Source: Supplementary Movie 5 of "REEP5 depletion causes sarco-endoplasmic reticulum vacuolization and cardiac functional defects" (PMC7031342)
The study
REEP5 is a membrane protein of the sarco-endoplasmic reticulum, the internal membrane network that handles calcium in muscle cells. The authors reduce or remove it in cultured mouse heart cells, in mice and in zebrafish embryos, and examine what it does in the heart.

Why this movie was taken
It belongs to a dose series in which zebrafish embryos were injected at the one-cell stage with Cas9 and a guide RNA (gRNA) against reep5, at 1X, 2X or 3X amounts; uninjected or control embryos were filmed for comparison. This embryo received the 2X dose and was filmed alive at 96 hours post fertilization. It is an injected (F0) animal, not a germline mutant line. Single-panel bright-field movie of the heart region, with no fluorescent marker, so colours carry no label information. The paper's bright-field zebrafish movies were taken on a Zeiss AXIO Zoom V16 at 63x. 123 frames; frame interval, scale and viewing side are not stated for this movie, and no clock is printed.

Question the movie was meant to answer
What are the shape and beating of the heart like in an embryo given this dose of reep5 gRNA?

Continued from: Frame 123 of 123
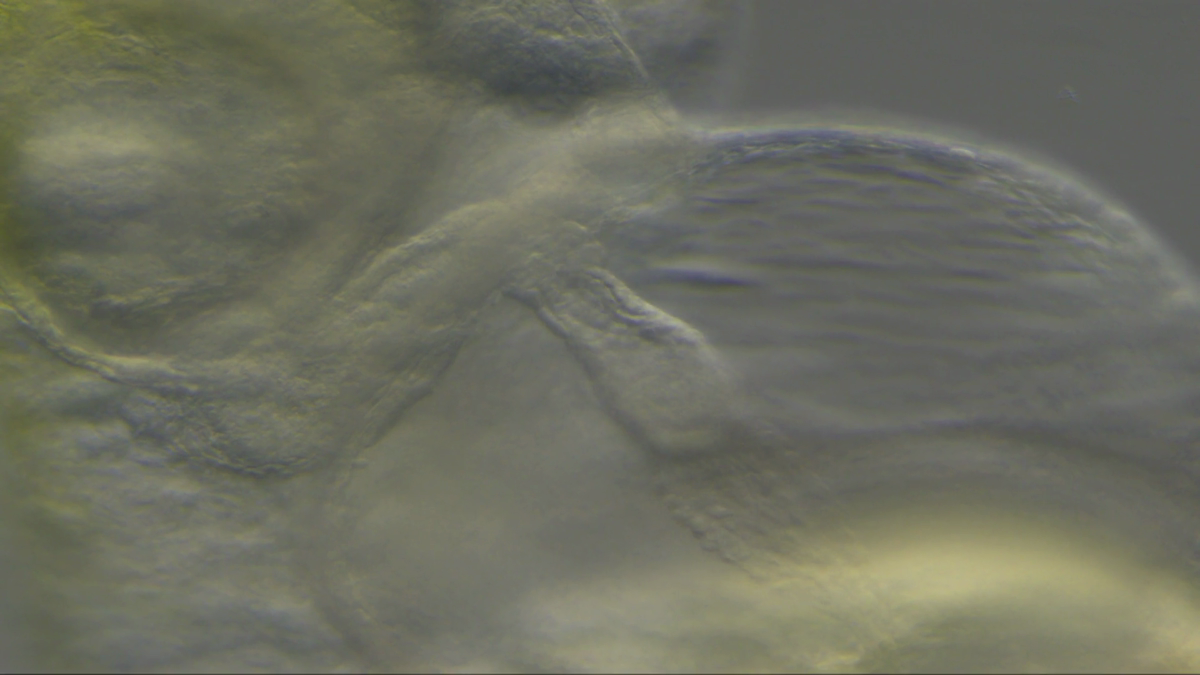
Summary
The zebrafish heart normally moves blood from a thin atrium into a thicker ventricle, and each beat needs calcium released from and returned to the sarcoplasmic reticulum, where REEP5 sits. In this 96-hour embryo the heart is one nearly straight tube drawn out from the yolk to the head across a swollen pericardium from frame 1 onward. Its yolk-side part, presumed atrium and inflow, beats throughout. The inflow wall crumples and the tube shortens within three to four frames while the segment toward the head, the presumed ventricle, widens, its head end last (frames 1–6). That segment then narrows in the opposite order, head end first, as the tube lengthens and the inflow expands (frames 6–12). About 11 evenly spaced cycles, each close to 10.8 frames, have similar excursion, with no dropped or alternating beats. Frames 33 and 77 show nearly the same lengthened state, and frame 123 ends in a shortened one. The presumed ventricle changes shape in step with the atrium but its outline area varies by only about 4%, so no clear squeeze is seen in any beat. No stream of blood cells appears, so forward flow is unproven.

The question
The movie answers most of it. Shape is clear: the pericardium is severely swollen and the heart is stretched, tubular and unlooped, as frames 1, 33, 77 and 123 all show, whereas the control side view has a compact heart in a snug sac. Beating is clear for the presumed atrium, which is regular but has a small stroke (compare frames 1 and 6, or 77 and 123). No separate ventricular contraction is visible; the authors' description of this movie likewise reports no looping and no ventricular contraction. They also report a slowed heartbeat, but beats per minute and output cannot be obtained here without a frame interval and scale. One F0 embryo, with no control in this movie, cannot establish dose dependence or a specific reep5 effect.

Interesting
First, the chambers seem mismatched: the atrium beats while the presumed ventricle is only stretched and released. This could mean atrioventricular block or weak ventricular muscle. Confidence is moderate, because chamber identity is inferred from position between yolk and head. Calcium and voltage imaging with chamber markers would separate an absent signal from a signal without contraction.

Second, the presumed ventricle opens from the yolk side toward the head but narrows from the head back toward the yolk, as the inflow expands. Fluid may slosh back and forth without net output, or a backward contraction may pass along it. The sequence is fairly certain, the cause is not. Faster imaging with tracer beads or labelled blood cells, plus calcium mapping, would show flow direction and conduction.

Third, blood cells are not evident in the heart. They may be few, or pooled elsewhere because output is poor. In a companion movie, a 2X-injected embryo shows no blood moving through its trunk vessels beside a control with brisk flow; whether it is this same animal is not stated. Confidence is low in these low-contrast heart images. A red-cell reporter or haemoglobin stain across the whole larva would distinguish these, and Cas9-only controls and reep5 mRNA rescue would test specificity.

